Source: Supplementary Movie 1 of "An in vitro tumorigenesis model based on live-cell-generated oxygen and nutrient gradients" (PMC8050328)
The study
The authors culture mouse 4T1 mammary tumour cells, and in other experiments macrophages, in a restricted exchange environment chamber (REEC). Cells sit on glass in a thin lower compartment (roughly 0.1 mm high). A coverslip with one small central opening (about 0.7 mm wide) separates it from a larger volume of medium above, so oxygen and soluble molecules are exchanged only through that opening. The chamber is used as a flat, easily imaged model of the tumour environment.

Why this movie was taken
To follow live cells over days under the chamber top. The cells are 4T1 cells expressing GFP (green), which marks the cells themselves; there is no oxygen or death marker. The protocol places the chamber top on a 70–80% confluent layer. Plan view, single panel, 4x magnification, one image every 2 h. The clock at upper left runs from 0 to 62 h. The white circle marks the chamber opening. Scale bar 500 µm. No drug treatment is stated.

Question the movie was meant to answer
How do the distribution, movement and number of cells change over time, if at all, at different distances from the opening?

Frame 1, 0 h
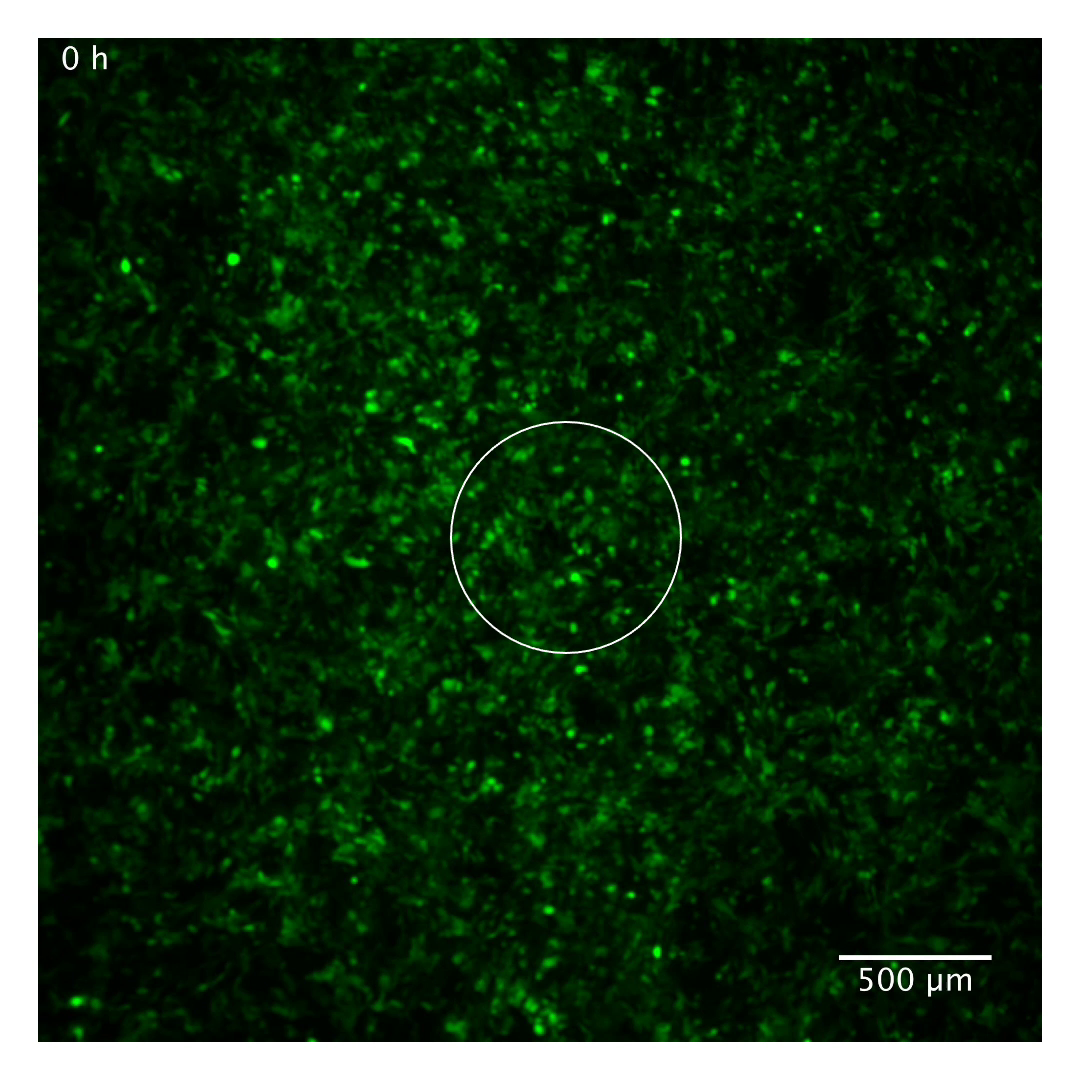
4T1 cells are adherent, fast-dividing mouse mammary carcinoma cells, here sharing a film of medium only about 0.1 mm deep. In open culture, medium above every cell replenishes oxygen and glucose and dilutes lactate and acid. Under the coverslip, supply and waste removal must pass through the single opening, then sideways past other consuming cells, much as tissue depends on a distant vessel. Oxygen can diffuse a millimetre in minutes, but a dense layer could probably exhaust this thin film's store within an hour or so. Respiration should therefore build a gradient falling away from the opening, with nutrients and wastes forming slower ones. The experiment asks whether cells then survive, divide or move differently with distance.

At 0 h the population has not organised around the opening: GFP-expressing cells occupy the area beneath it and the surrounding layer out to the field edges, more than 1 mm away, at broadly similar density. The layer is patchy, with small gaps between clusters, as expected of a subconfluent culture. Many cells look elongated, so probably attached and spread; scattered bright, compact ones may be rounded, dividing or simply high expressors. GFP reports neither oxygen nor viability, so any chemical gradient already forming is invisible here.

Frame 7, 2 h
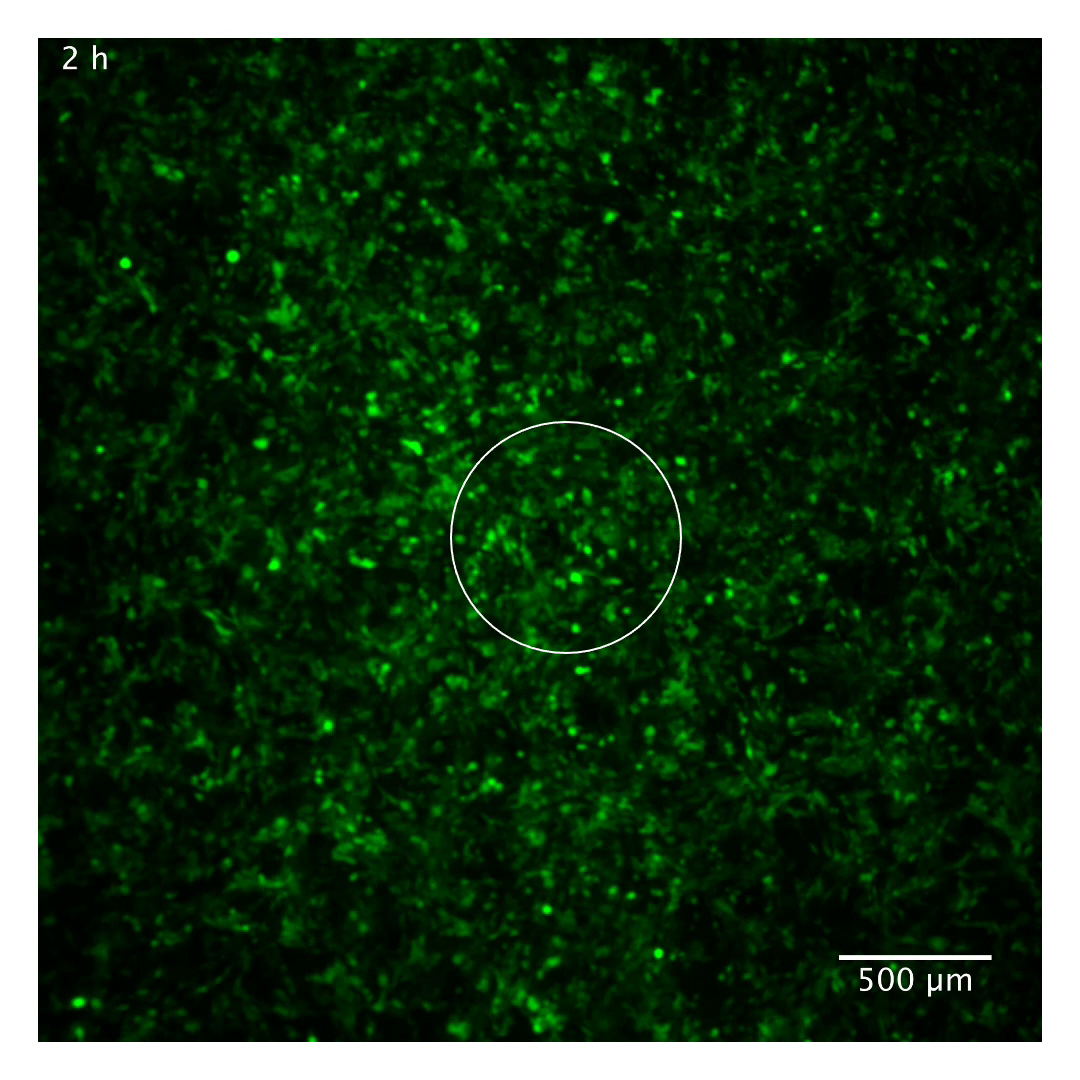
The 4T1 layer still looks like one population two hours in, but the cells nearest the opening have already shifted slightly toward it. The same clusters and gaps persist beneath the opening and out to the field edges. Cells within about 300 µm beyond the rim move together by some 10 µm inward on every side, up to about 20 µm on one flank, whereas cells farther out hardly move. That is less than a cell length, but its symmetry is not what random crawling and jostling would give. It could be an early response to better exchange, or cells and fluid settling after the top was placed; one interval cannot separate these. One bright cell far from the opening has become rounder, perhaps for division or through loosened attachment.

By now respiration has probably drawn oxygen down away from the opening, so the lack of any density pattern suggests that visible responses lag behind the chemistry. Cells can switch to glycolysis within minutes, whereas slowed division, sustained migration or death usually take hours to days to change density. GFP would also lag: new chromophores need oxygen to mature, but existing GFP is stable. GFP brightens somewhat more beneath the opening than far away, too little and too early to read as growth.

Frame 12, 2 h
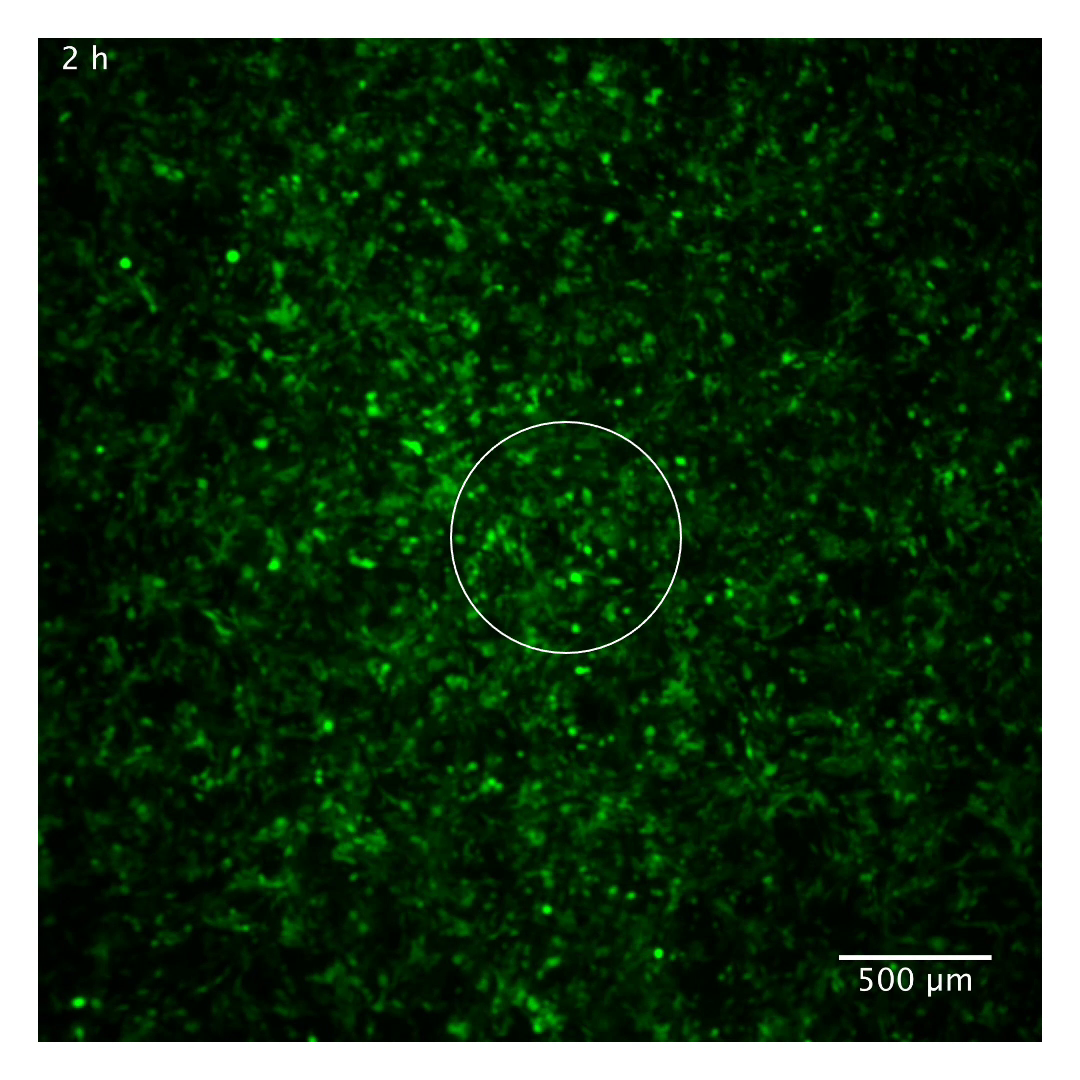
No biological time has passed for the 4T1 cells here: the clock still reads 2 h, and every recognisable cell, cluster and gap, beneath the opening and far from it, keeps the same position, shape and GFP signal. This is the same 2-hourly image held on screen, so the stillness does not show that cells have stopped crawling or dividing, or that low oxygen has arrested them. Nor does the unchanged roundness of the bright cells far from the opening favour either division or loosened attachment, since a mitotic cell would need a later time point to reveal two daughters. The earlier reading stands: at 2 h the layer shows no sorting by distance, and any oxygen or nutrient gradient remains an inference.

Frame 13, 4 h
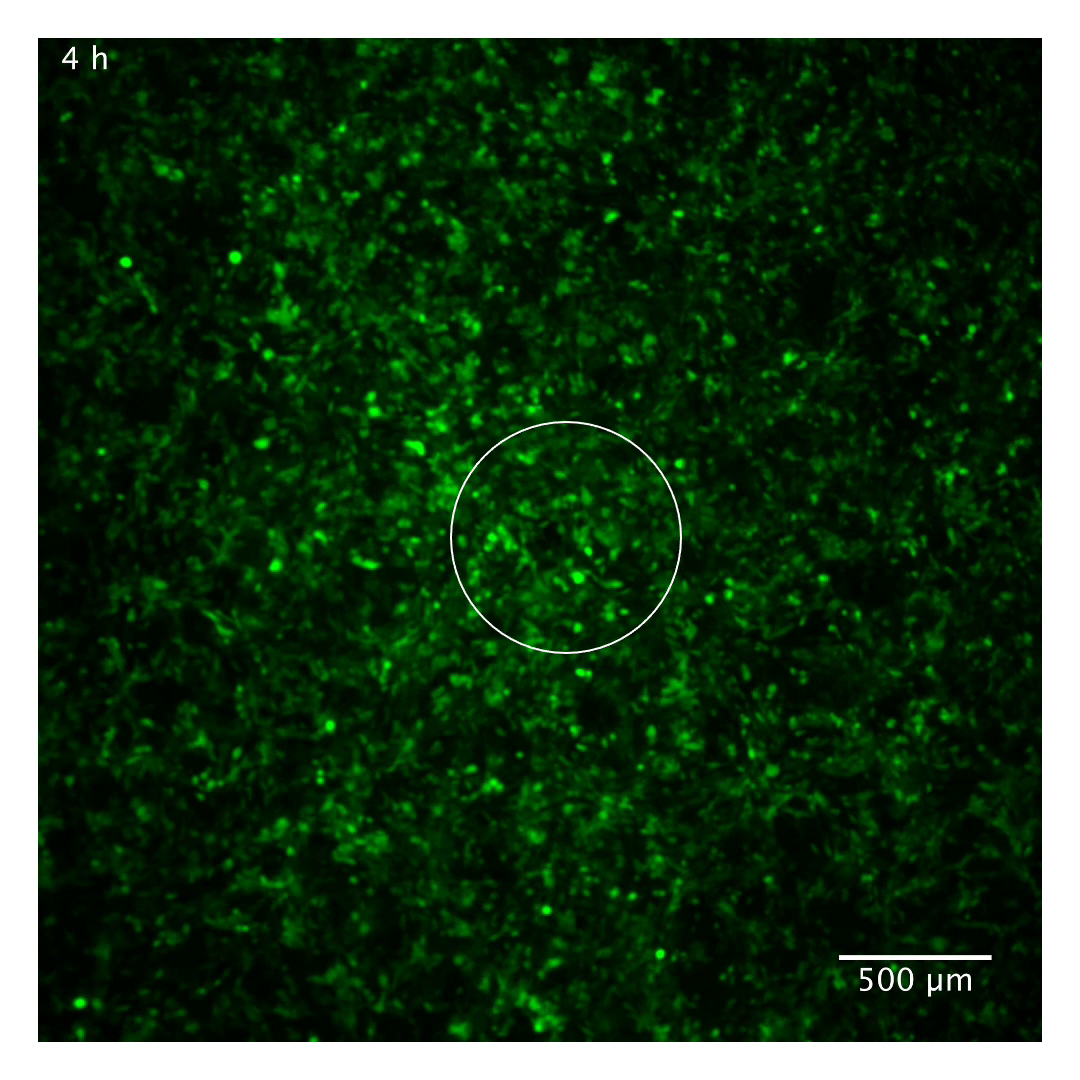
The first difference with distance may be appearing, in cell shape rather than number. Beneath the opening, many 4T1 cells that were compact at 2 h now look longer and overlap in streaks, while most cells farther out keep their shapes and arrangement. Cells with the best exchange may be spreading and crawling more, since actin remodelling and adhesion turnover need ATP and respond to growth factors. Recovery from disturbance when the top was placed is also possible, as is a small focus change under the aperture; one interval cannot separate these.

No inward migration is evident: bright cells far from the opening share a shift of a few micrometres, better explained by stage drift than crawling. Two of these remain compact and undivided. Mitotic rounding usually lasts about an hour, so loose attachment now seems likelier than division. Just outside the opening, one bright cell has become a two-lobed pair, possibly dividing. Density shows no clear change, and GFP cannot reveal whether oxygen drives the difference.

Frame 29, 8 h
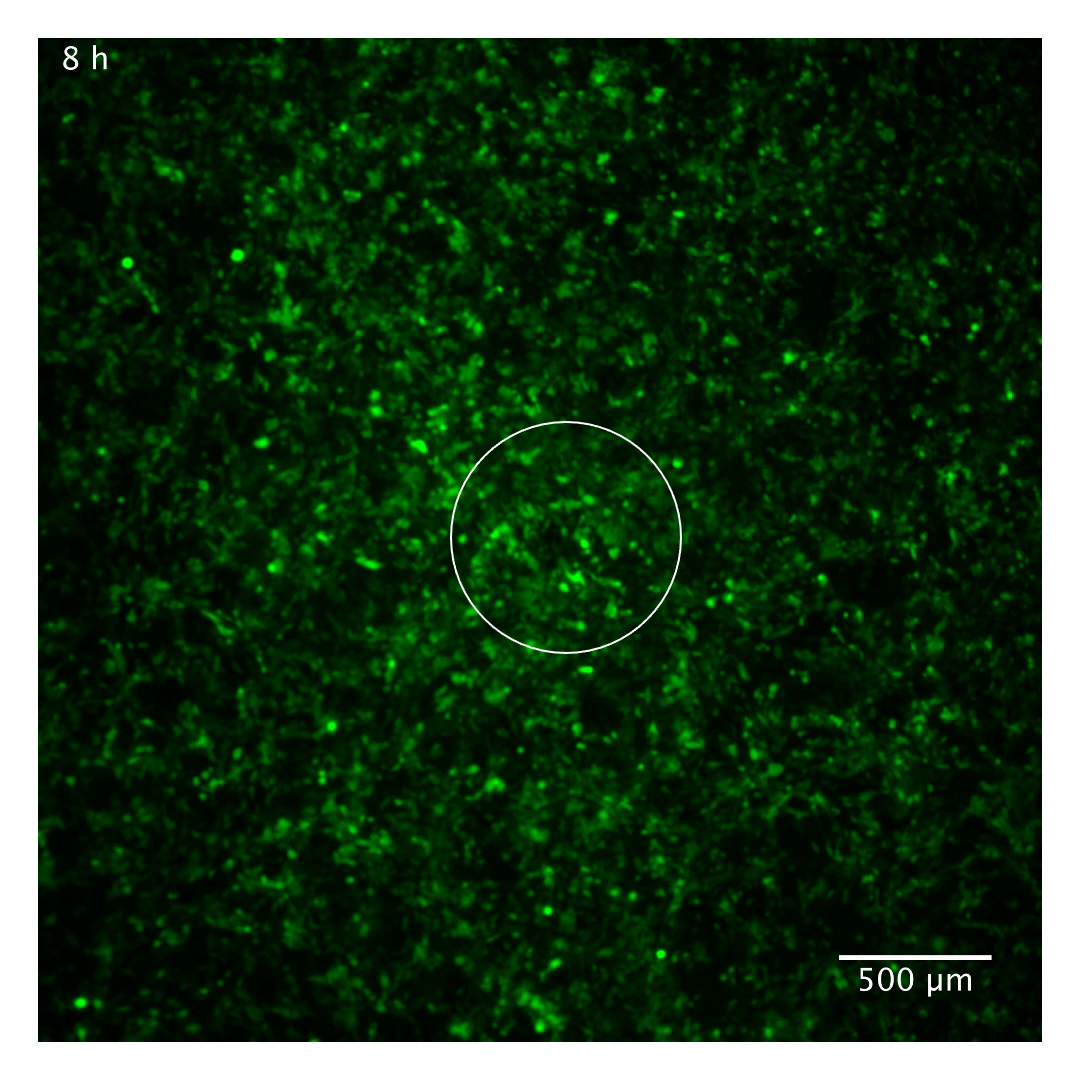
The 4T1 cells are now dividing into two behaviours: those beneath the opening keep rearranging, while those farther out are nearly stationary. Across both 2-hour steps, cells under the opening change shape and partners, and one compact cluster opens into an arc. Outside, most clusters, gaps and even individual outlines persist, apart from a small shared drift. This persistence makes a one-off focus change less likely and favours a real motility difference.

Freely supplied 4T1 cells would be expected to crawl a cell length or more in 4 h, so the outer cells are probably restrained. Low oxygen, falling glucose or accumulating acid could limit ATP for actin turnover; reduced growth-factor supply is another possibility. Retained GFP argues against widespread lysis but does not prove viability.

No inward migration or clear density change is evident. The two-lobed pair just outside the opening is now one elongated shape, weakening my suggestion of division.

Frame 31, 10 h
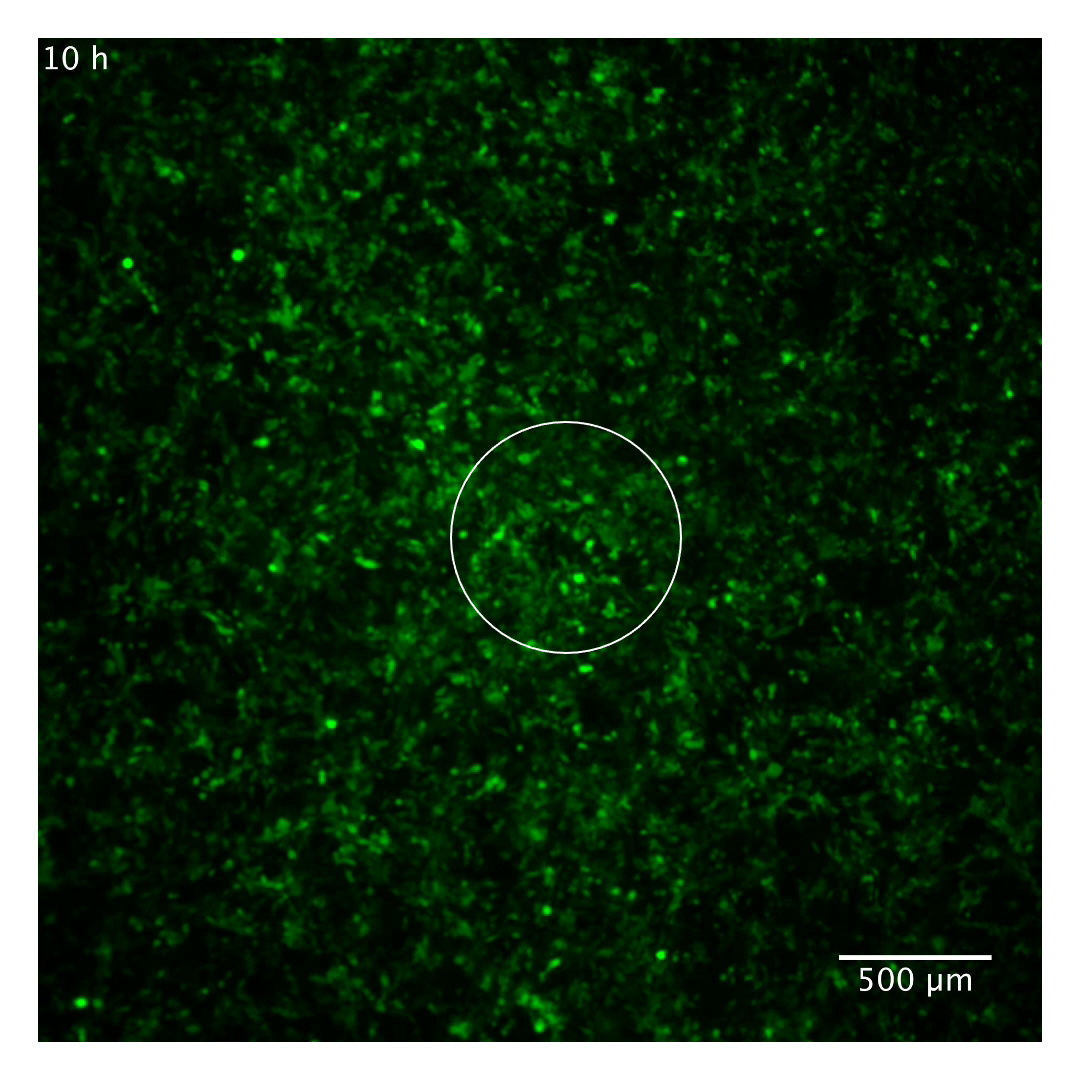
The 4T1 cells beneath the opening remain the mobile part of the population: within 2 h, a branched streak near the centre resolves into a compact bright cell and separate neighbours, and the arc of cells beside it loosens and changes outline. That compact cell could be retracting or rounding for division; no daughter pair is visible. One bright cell just outside the rim also shifts by about a cell length or less, and cells in the first 150 µm or so beyond the rim rearrange more than those farther out, so the mobile zone probably extends past the edge, as a diffusive gradient would allow.

Farther out, clusters, gaps and single outlines still persist. The contrast has now lasted several hours, which fits continued restraint by poor exchange, though which solute is limiting remains unknown. Cells everywhere look about a tenth dimmer, beneath the opening as much as outside it, so bleaching or focus explains this better than acid or oxygen effects on GFP in starved cells. The brightest compact outer cells remain undivided, further weakening mitosis as their explanation. Neither inward migration nor a clear density change is evident.

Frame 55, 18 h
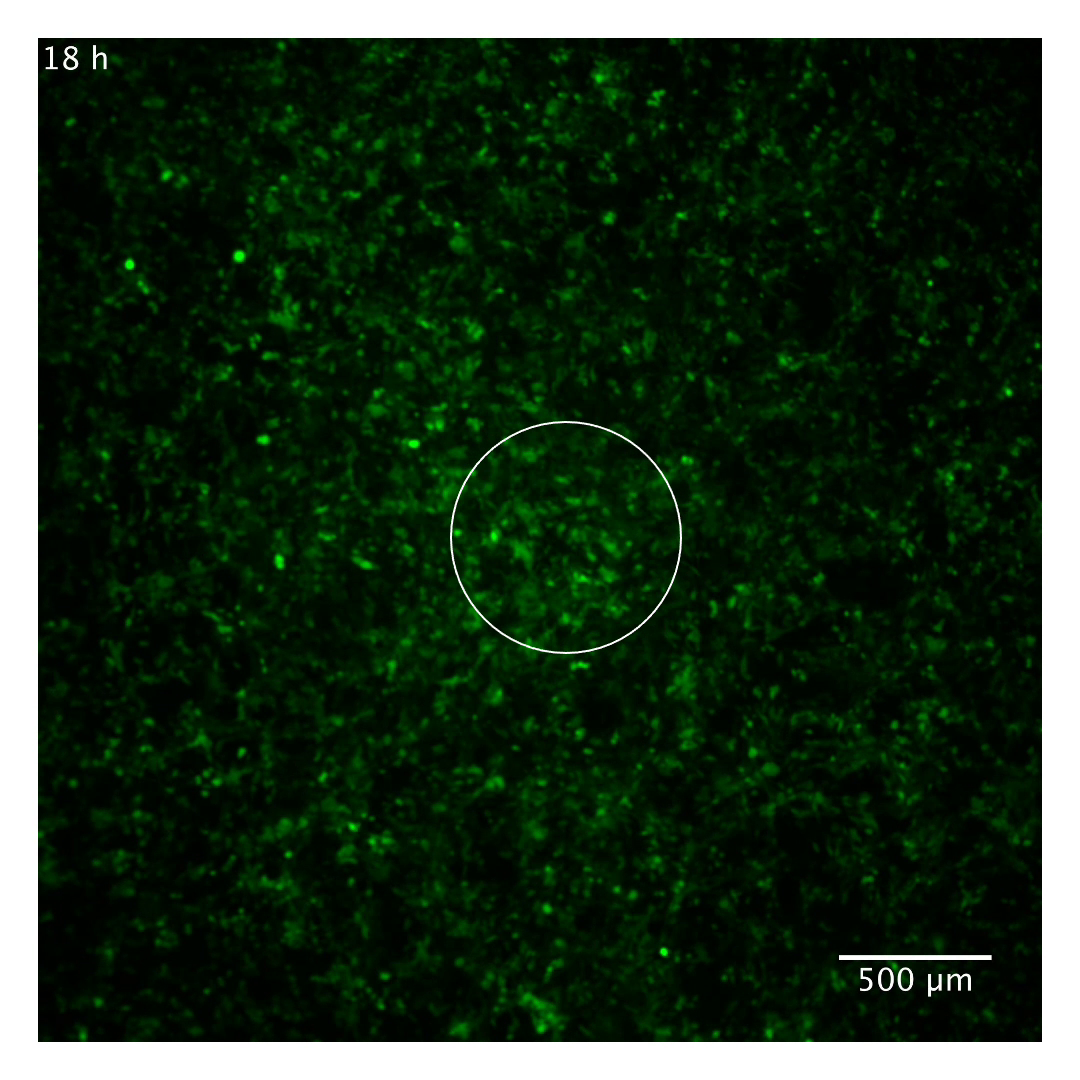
The 4T1 cells beneath the opening keep turning over their contacts, while the outer layer stays in place and a few of its cells begin to fail. Of the bright compact cells far out, one loses most of its GFP between 12 and 14 h, leaving a dim remnant in the same spot, and another fades from 14 h and is gone by 18 h; neither leaves evident daughters. The first fits partial leakage, flattening or a change of height; the second, lysis or detachment out of focus. GFP cannot confirm death, and others persist undivided.

The gradual dimming is nearly as strong beneath the opening as outside, so bleaching or focus probably explains most of it. Many outer cells also look smaller and more dot-like while staying in place, which could mean retraction as ATP and adhesion fail. Under the opening, the brightest central cells fade or spread into elongated neighbours, the central gap partly fills, and the layer stays more continuous than its surroundings. Crawling or some division could fill that gap.

Very slow collective motion may be starting, in opposite senses: cells just outside the rim shift about 5–10 µm away from the opening over 8 h, and those about 500 µm beyond it a similar distance inward. This is far too little to change cover.

